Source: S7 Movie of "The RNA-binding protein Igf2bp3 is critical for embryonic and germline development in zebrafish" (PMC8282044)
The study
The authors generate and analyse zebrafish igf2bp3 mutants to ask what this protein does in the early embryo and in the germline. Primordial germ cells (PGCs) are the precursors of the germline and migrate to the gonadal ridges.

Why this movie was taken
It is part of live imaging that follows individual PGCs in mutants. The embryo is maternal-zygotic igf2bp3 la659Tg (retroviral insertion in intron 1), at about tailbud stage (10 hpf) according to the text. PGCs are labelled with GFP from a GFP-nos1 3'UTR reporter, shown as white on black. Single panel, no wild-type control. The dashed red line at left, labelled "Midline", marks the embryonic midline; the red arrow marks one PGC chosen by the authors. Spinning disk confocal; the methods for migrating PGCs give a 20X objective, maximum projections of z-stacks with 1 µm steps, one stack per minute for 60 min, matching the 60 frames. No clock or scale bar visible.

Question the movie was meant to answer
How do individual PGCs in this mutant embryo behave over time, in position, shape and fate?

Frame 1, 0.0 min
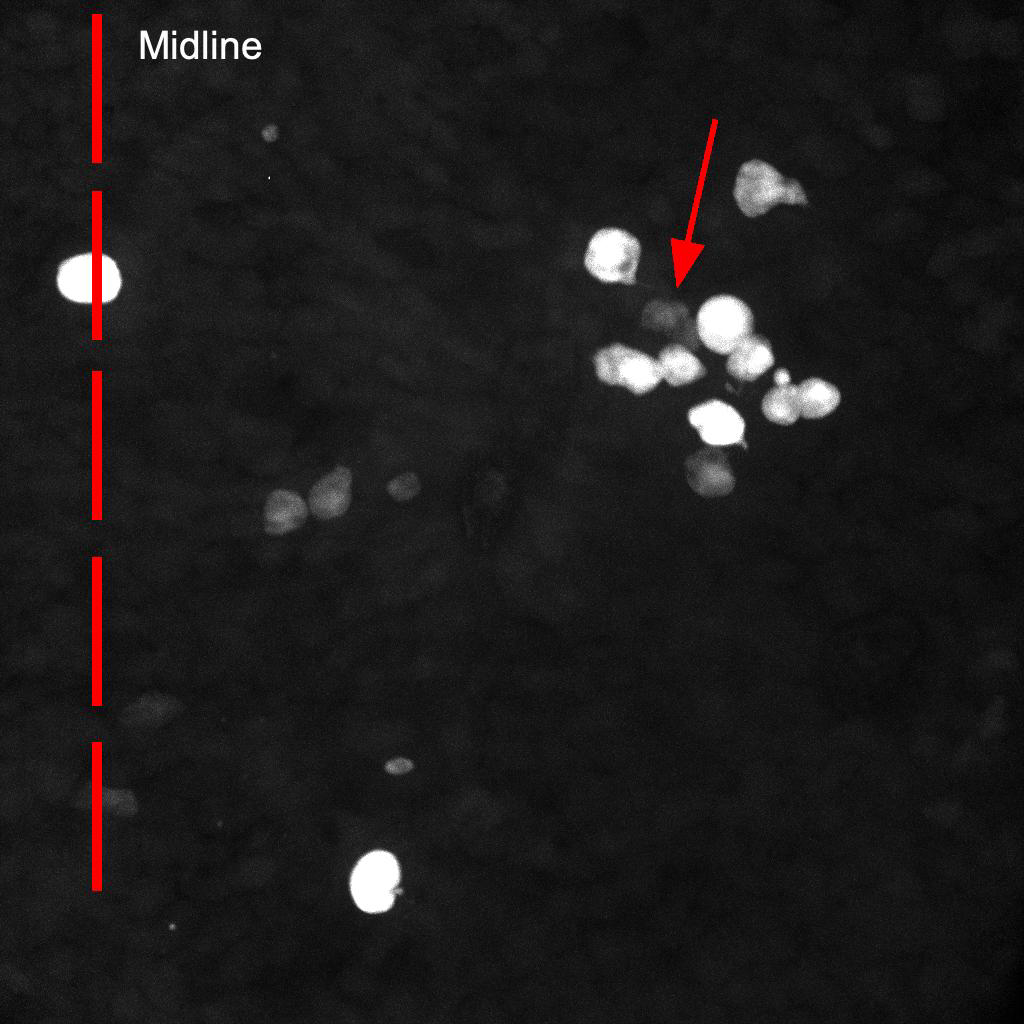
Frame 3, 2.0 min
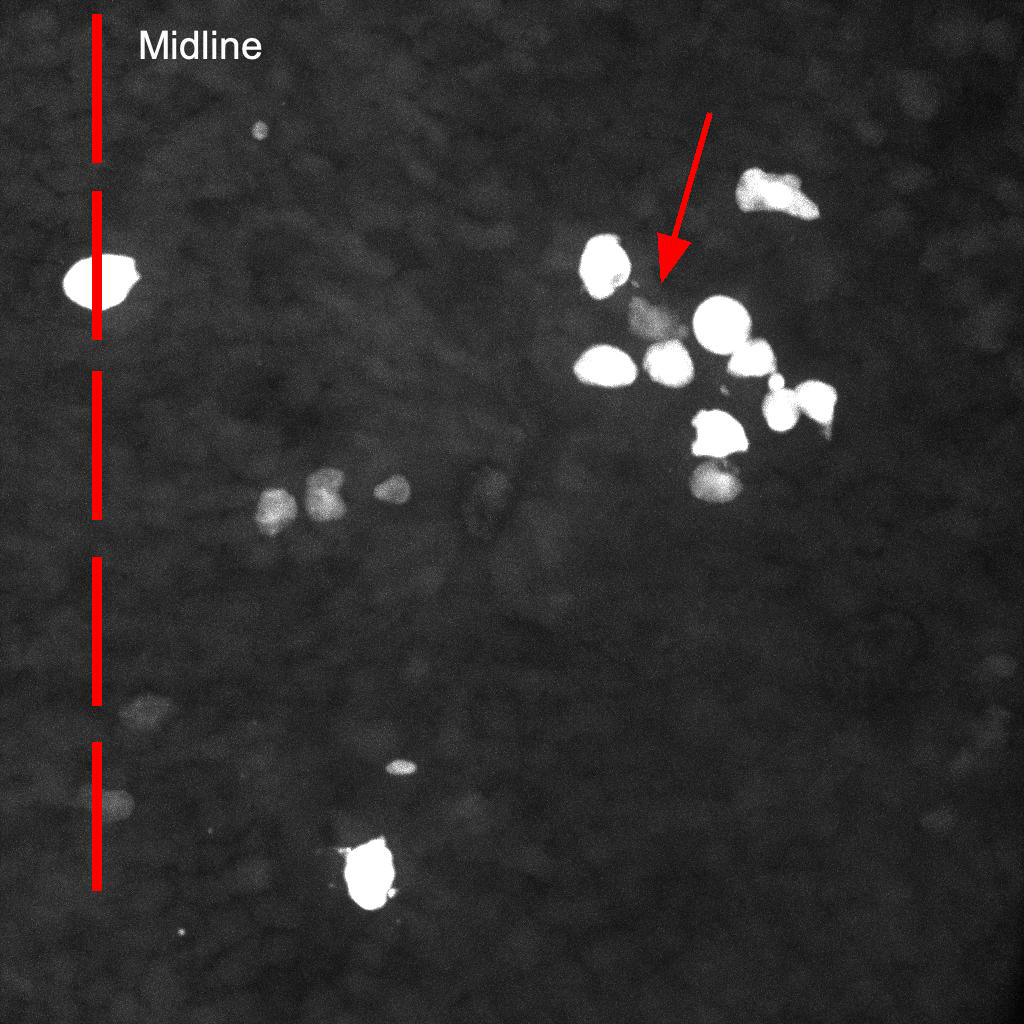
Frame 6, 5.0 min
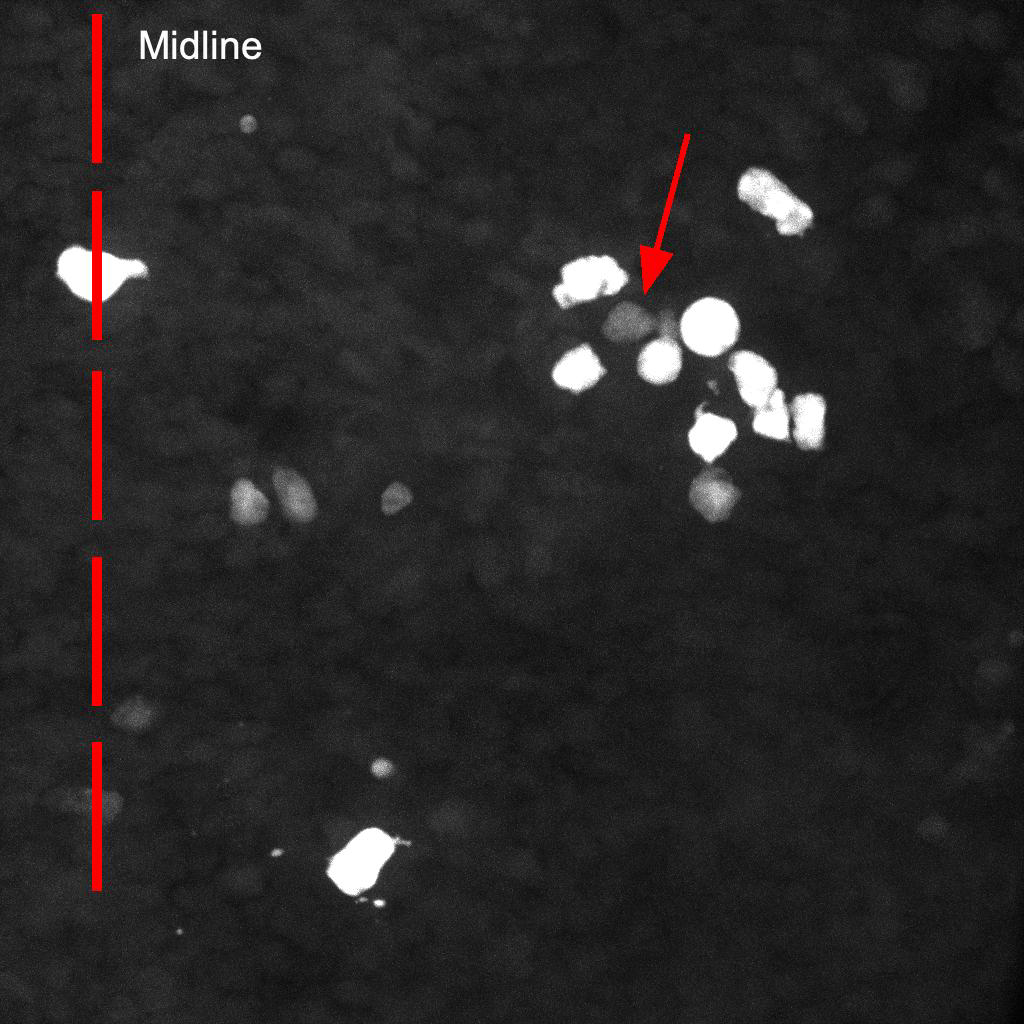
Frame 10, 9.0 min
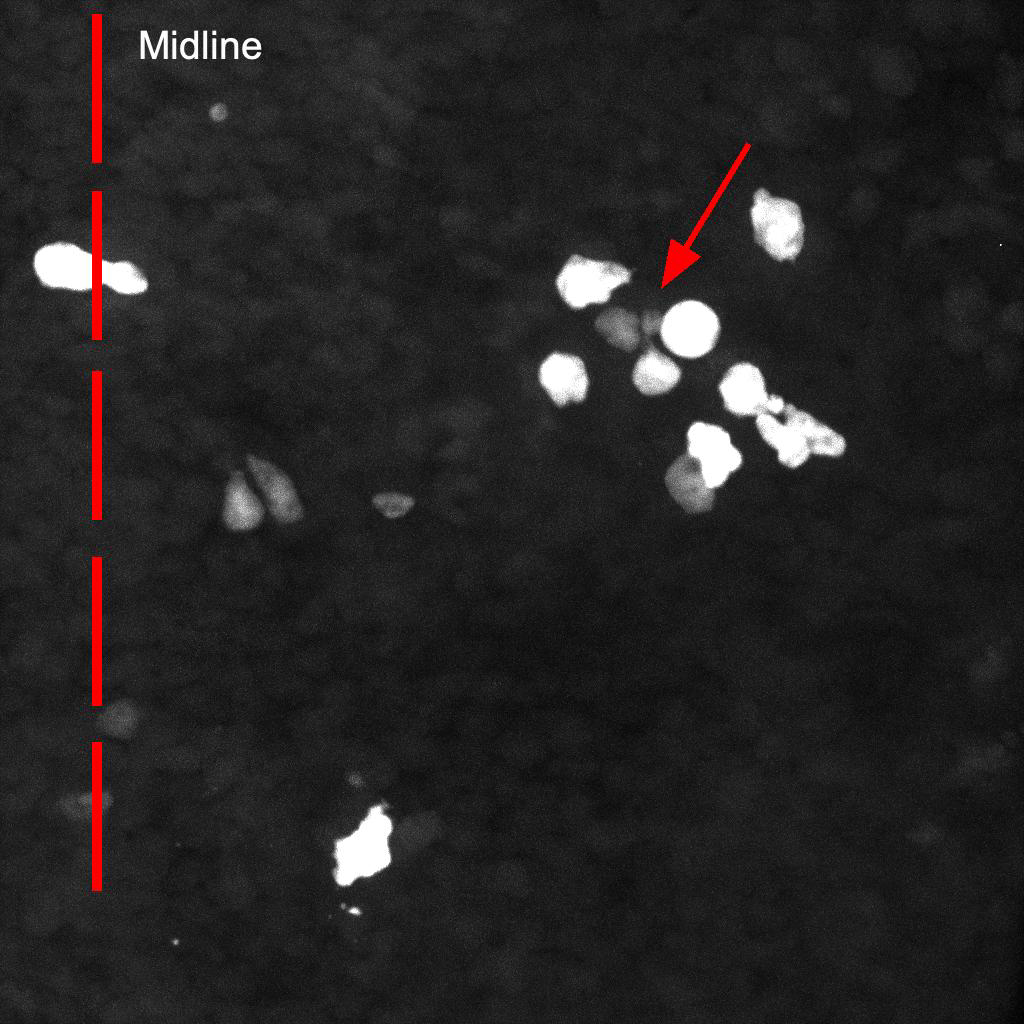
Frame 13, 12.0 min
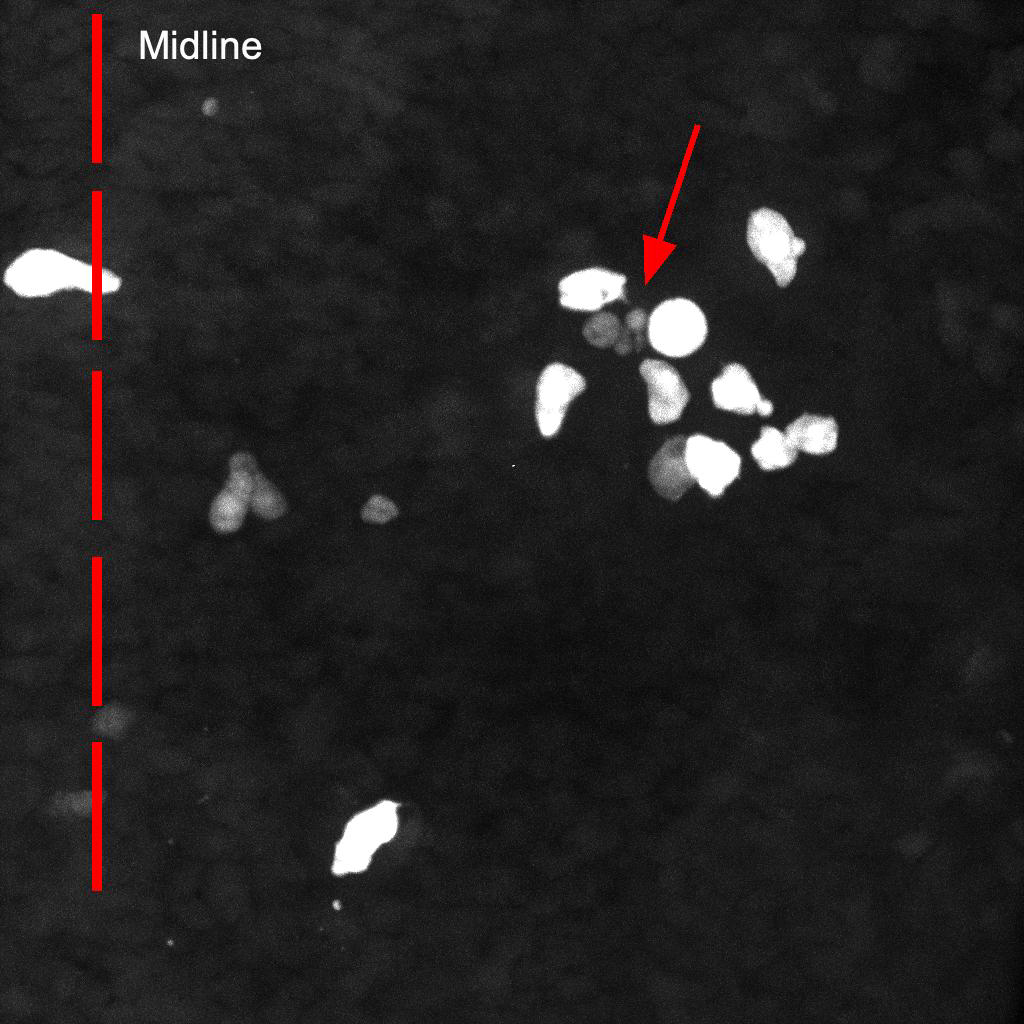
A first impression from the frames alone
Long-lived necked buds, possibly made twice by the same surviving PGC. Seen: a small round bead touches this cell or its neighbours at 0-12 min. From 33 min a bright bead on a narrow neck appears and remains identifiable until about 57 min, probably detached late. Both outlast migratory blebs, which generally come and go within minutes. The distant PGC likewise carries a bud through its mitosis from about 43 to 59 min. Inference: healthy-looking PGCs may be shedding cytoplasm as stable lobes, as C. elegans PGCs do before endodermal cells remove them. That would make small GFP globules an unreliable sign of cell death. The link between the early and late bead is uncertain because cells overlap at about 20-24 min.

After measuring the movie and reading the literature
A long-lasting bead beside a surviving germ cell
In this mutant fish embryo one moving germ cell out of about a dozen carries a small round GFP bead for about half an hour, but the movie cannot show whether the cell made it or picked it up, and the two other supposed examples do not support one cell making buds twice.

What cannot be tested comes first. Without z-sections, a membrane label, neck photobleaching or a death marker, this movie cannot show whether a germ cell made the bead it carries, and wild-type beads could not be counted at useful resolution.

What is seen is one long-lived bead, on one of about twelve bright germ cells. A nub appears at the outline of an outer PGC at frame 27 and is followed without a gap to about frame 58. It is about 5-6.5 um wide by my estimate from the Fig 7A scale bar. The notch is deepest at frames 49-54, where intensity mostly drops to 0.40-0.45 of the dimmer peak, then shallows again in the blur, so detachment is not shown. Ordinary buds on the distant PGC change within one or two frames, so this bead is unusual.

The idea that the same cell made two buds came out against. At frames 1-2 the early bead has a bright link to cell B and a dark gap to cell A; at frames 11-13 the link is to A and the gap to B. Either a loose body changed partner or one bud vanished and another formed. Between frames 21 and 26 the likely host is saturated and overlapped, so the early and late beads cannot be joined. The distant example also weakens: a dim object sits beside that PGC about fifteen frames before the supposed onset. It seems to travel with the PGC, which argues against passive background debris, but the drift estimate is poor.

In S8, another mutant, globules lie against live PGCs and are separate minutes later. None of five other movies shows a half-hour bead; S2 and S3 are weak negatives, and S5 and S6 are too short.

For the late bead, a stabilised lobe of the host and an adhering fragment are about equally likely. Emergence from the outline and matching brightness favour the lobe; the partner switch and nearby fragmentation favour the fragment.

The paper's Fig 7A contains the bead, unmarked. It reports 7/49 fragmented mutant PGCs against 0/83 in wild type and extra blebbing. Figs 5, S6 and S7 add only numbers, positions and tracks. The nearest known result is in Drosophila: Neurl4 mutant PGCs carry small germ-plasm-positive vesicles on fine stalks or loose nearby, without Caspase-3, and germ cells are lost. C. elegans PGC lobes are a looser analogy. What remains new is only the live duration in one zebrafish mutant cell.

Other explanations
1. Pre-existing fragment adhering to or overlying the PGC (about 0.43). FOR: partner switch of the early bead; fragmenting PGC in the same field; distant 'bud' preceded by a dim object; in S8 one globule lies against a PGC's rear at frame 40 and is free by 43, and another meets a PGC at 44-46 and a globule is separate again at 47. AGAINST: late bead is as bright as its host, emerges from its outline, and stays 30 min. 
2. Early death of the host (about 0.07). FOR: paper's 14% fragmenting mutant PGCs. AGAINST: host stays whole and motile until it dims along with its neighbours. 
3. Division remnant or bridge between A and B for the early bead (about 0.05). FOR: lies between touching cells. AGAINST: dark gap to A at frames 1-2, no division seen, large for a midbody (established knowledge). 
4. Noise or display artefact (about 0.03). AGAINST: tracked through 30 consecutive frames.

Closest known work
Nearest: PMC4542285 (opened, passages). Drosophila Neurl4 mutant PGCs have small Vas-positive vesicles joined to a larger cell by a fine stalk or lying nearby unconnected, also displaced vesicles during migration; PGC number falls; Caspase-3 negative at stage 5, so not apoptosis. Same: stalked or loose small bodies at mutant PGCs and germ-cell loss. Differs: fly, fixed cells. Left as new: only a live 30-min duration, in one zebrafish igf2bp3 mutant cell, origin unproven. 
PMC8282044 (opened, source): same embryo; fragments and blebs read as cell death. 
PMC9536838 (opened, passages): C. elegans PGC lobes are cannibalized by endoderm; here no removal or organelle label. 
PMC9337749 (opened, passages): blebs normally grow over tens of seconds then retract or are followed by another; 'stable' leader blebs are large and in other cells. 
PMC8260996 (opened, passages): zebrafish PGC blebbing; no shed blebs in the passages found. 
PMC6391022, PMC10110502 (abstracts only): ordinary zebrafish PGC blebs.

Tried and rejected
'Made twice by the same PGC': came out against. The early bead's bright link is to B at frames 1-2 and to A at 11-13, and frames 21-26 are saturated even in a saturation map. 
Distant PGC as an independent example: rejected as a new bud; a dim neighbour precedes the stated onset by about 15 frames. 
Detachment by valley depth: deepest at frames 49-54 but rises again later; limited by saturation, blur and hand-guided centres. 
Tissue drift test for the distant bead: patch registration gave about -43 px by frame 45 from frame 24, less than the bead's own shift (about -76 px, frames 28-45), so it moves with the PGC rather than the estimated tissue, which counts against loose background debris; weak texture makes it unreliable. 
WT bead count: not done; S2 only viewed. 
Automatic PGC count: failed, touching cells merge.

